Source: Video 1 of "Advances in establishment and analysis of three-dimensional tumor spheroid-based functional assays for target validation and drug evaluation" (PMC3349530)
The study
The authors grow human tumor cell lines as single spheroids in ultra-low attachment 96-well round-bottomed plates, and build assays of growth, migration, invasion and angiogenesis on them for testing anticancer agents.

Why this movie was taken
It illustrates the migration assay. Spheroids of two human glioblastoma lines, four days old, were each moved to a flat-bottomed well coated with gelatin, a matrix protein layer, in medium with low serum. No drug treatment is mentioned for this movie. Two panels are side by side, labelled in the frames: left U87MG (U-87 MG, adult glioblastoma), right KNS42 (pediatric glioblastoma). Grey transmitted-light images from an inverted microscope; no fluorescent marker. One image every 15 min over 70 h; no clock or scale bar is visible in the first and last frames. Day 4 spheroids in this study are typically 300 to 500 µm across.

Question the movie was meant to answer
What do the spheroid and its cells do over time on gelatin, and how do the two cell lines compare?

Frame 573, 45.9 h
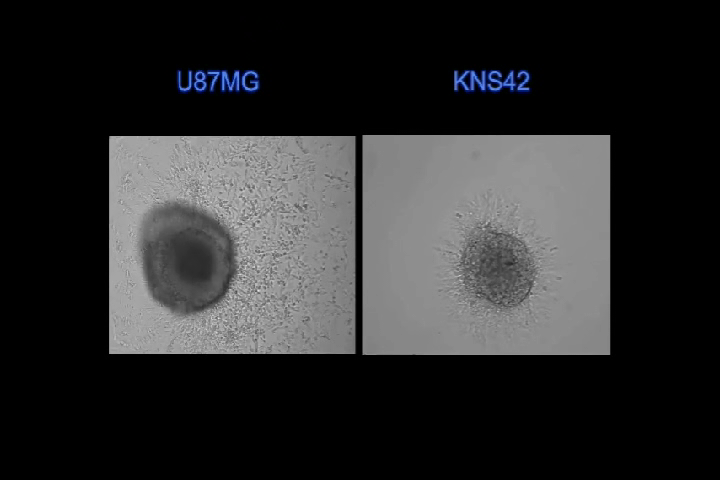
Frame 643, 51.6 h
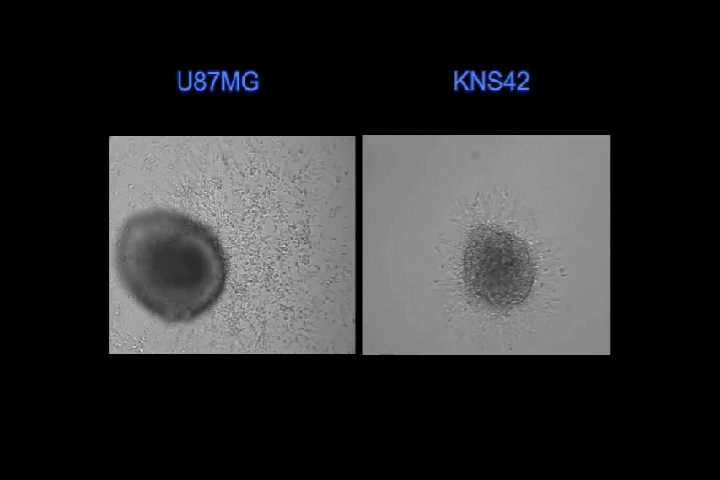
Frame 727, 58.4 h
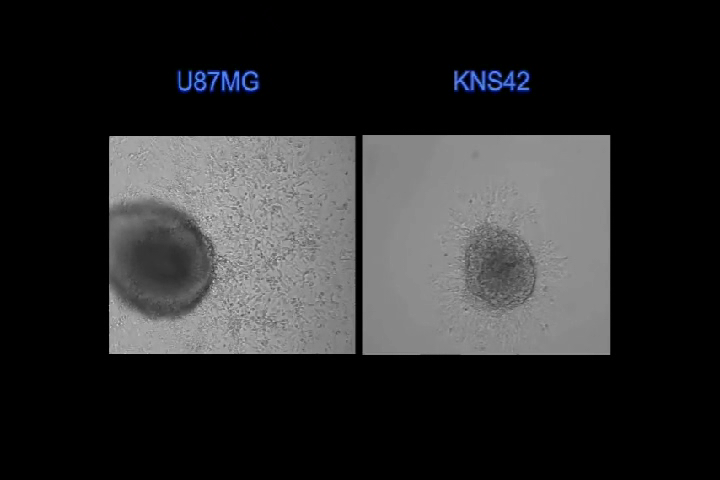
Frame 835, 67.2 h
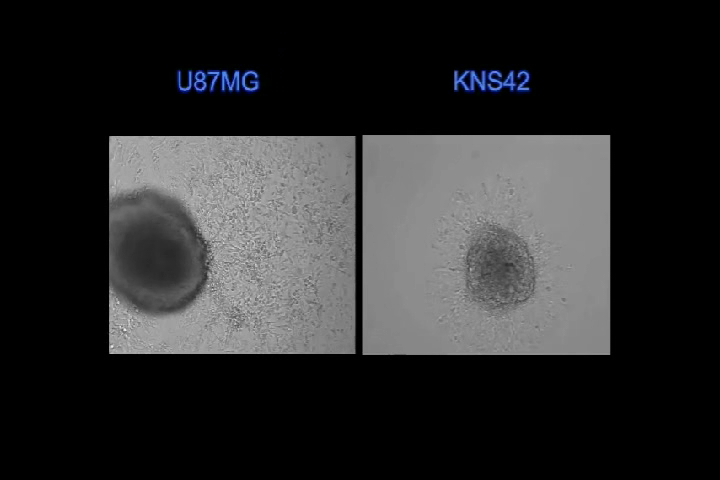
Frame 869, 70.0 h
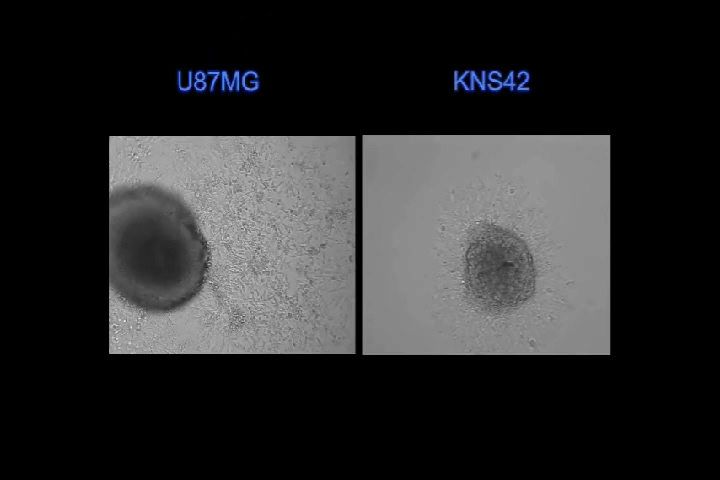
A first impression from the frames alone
Dispersed U-87 MG cells condense into a secondary cluster that becomes linked to the mass by a strand. Seen: a darker patch is already hinted at this place around 56-60 h, is a distinct cluster by 67.2 h, and from about 68 h a thin strand joins it to the trailing rim. Fainter dense patches elsewhere in the field late on suggest it may not be unique. Known: migrated U87 cells re-clustered around spheroids in other work (PMC7783155). Inference: as the mass retreats, tension may align cells into a cable, or traction-based attraction may gather cells into a new aggregate, so dispersal would turn into network or colony formation at high density. A fold in the cell layer is possible.

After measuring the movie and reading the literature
Scattered brain tumour cells form one tethered clump
In one well, part of a carpet of scattered U-87 MG brain tumour cells thickens into a single small dense clump late in the movie, and in the last two hours a narrow streak of cells joins it to the parent tumour ball; whether the cells were drawn together or piled up by division is not settled.

What cannot be shown comes first: no cell was tracked, division and death were not measured, and tension in the strand is untested. This is one clump and one strand in one well.

A U-87 MG spheroid on gelatin sheds cells that soon cover the surface; the authors describe fast single-cell dispersal. Late in the movie, some of that layer becomes dense again. At a spot below and right of the spheroid, local darkness against the surroundings rises from 4.9 grey levels at 40-45 h to 11.4 at 55-60 h, stalls, then climbs to 16.4 at 68-70 h. The site is the strongest spot in the field in 17 of 21 images at 55-60 h, only 13 of 24 at 60-66 h, and 16 of 16 after 66 h. During that last step the centre fills (dark-cell fraction 0.333 to 0.424), the ring around it thins slightly (0.253 to 0.234) and the field does not change. No image shift explains it. The site lay in a dense region from the first day.

From about 68 h a narrow streak, about 155 um long, joins clump and rim. It scores 8.5 against at most 3.1 at 320 other rim points, but the same place also scored above the rest at 58-62 h and was unremarkable between. The authors' own 70 h still of this well, in Additional file 3, shows the clump of round refractile cells and the streak more sharply, without comment.

How the clump formed is open. Thinning of the ring fits local gathering. Image flow is mostly against it: inward motion stands out in one of five time windows, and at 48-54 h flow was outward. The method recovers only about a third of imposed inward motion, so slow inflow can be neither claimed nor excluded. Division and piling up in a crowded place remains a good alternative.

Weaker patches elsewhere are not established. The other two movies have no migrated layer, so repetition cannot be tested; clumps and streaks in Fig 7c are only loose support.

The kind of behaviour is known. The nearest paper shows tumour aggregates, U87 among them, coalescing in Matrigel, with contracting multicellular cables; U87 cells leaving spheroids re-cluster on Geltrex; dense breast cancer layers form clumps around senescent cells. What is left as new is a tethered secondary clump arising in a dispersed layer on flat gelatin, within limited searches. Labelled nuclei followed from 45 h and a cut across the strand would decide it.

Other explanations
1. Local division and piling up. For: site dense from early on, round refractile cells, inflow unproven. Against: the surrounding ring thins slightly while the centre fills, and disk dark-cell fraction rises by about a quarter within about 4 h, fast for division in 2 % serum (inference). About 35 %.
2. Cells left behind by, or drawn out from, the retreating spheroid; strand as trail or pulled fold. For: the strand starts at the trailing rim among bright round cells. Against: the clump lay about 180 um from the mass at 47 h, and the right rim had nearly stopped (x=208-209) from 60 h, before the strand stood out. About 20 % for the strand, 10 % for the clump.
3. Dying or settled debris. Refractile cells may be dying; no marker. A passive pile would not explain the late sharpening and ring thinning well. About 10 %.
4. Focus, compression or lighting artefact. Against: local in the field, and visible in the authors' separate still. Under 3 %. A focus change could still affect the dark-cell fractions.
5. Chance density fluctuation. Cannot be excluded before 55 h or for the weaker patches; poor fit at 66-70 h (16 of 16 images).
Rivals overlap, so figures are not exclusive.

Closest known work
Nearest: PMC4366230 (opened). Tumour cell aggregates in thick Matrigel, U87 included, coalesce; probe cells form a thick cable that contracts and pulls the smaller aggregate to the larger. Same: glioblastoma aggregates, multicellular cable from small to large aggregate. Different: 3D gel, hundreds of hours, aggregates not formed from an already dispersed layer, cable detailed in another line.
PMC7783155 (opened): U87 spheroids on Geltrex; single cells migrate out, then move radially and re-cluster; a self-made attractant is proposed. Different: 24 h, small spheroids, no tethered secondary clump in the passages read.
PMC6043561 (opened): senescent cells in a dense MDA-MB-231 layer gather neighbours into 3D clumps. Different: cell line, no parent spheroid or strand.
PMC10483614 (opened) and PMC4607978 (opened): directed coalescence of clusters in 3D gels. PMC5338862 (abstract in search only): melanoma coalescence.
Left as new: one tethered secondary clump arising in the dispersed layer on flat gelatin within three days.

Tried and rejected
Corrected: an earlier statement that the clump was the strongest spot throughout from about 57 h held only for the printed 4-image means; image by image it is 17 of 21, then 13 of 24, then 16 of 16. General clumping of the layer: the coefficient of variation of dark-cell cover falls from 1.1 to 0.4 and stays there. Dark-cell fraction alone did not separate the clump from the dense region near the rim, z only 1.9-2.7 late on and higher early. First flow estimate found no convergence; injection test recovers about a third; finer grid gave one significant window of five. Strand score also raised at 58-62 h, and not distinctive at 62-68 h. Movement of the clump toward the mass (about 275 to 240 um) is within tracker wander, not claimed. Single cells, 2-4 px wide in a crowded compressed image, were not tracked.

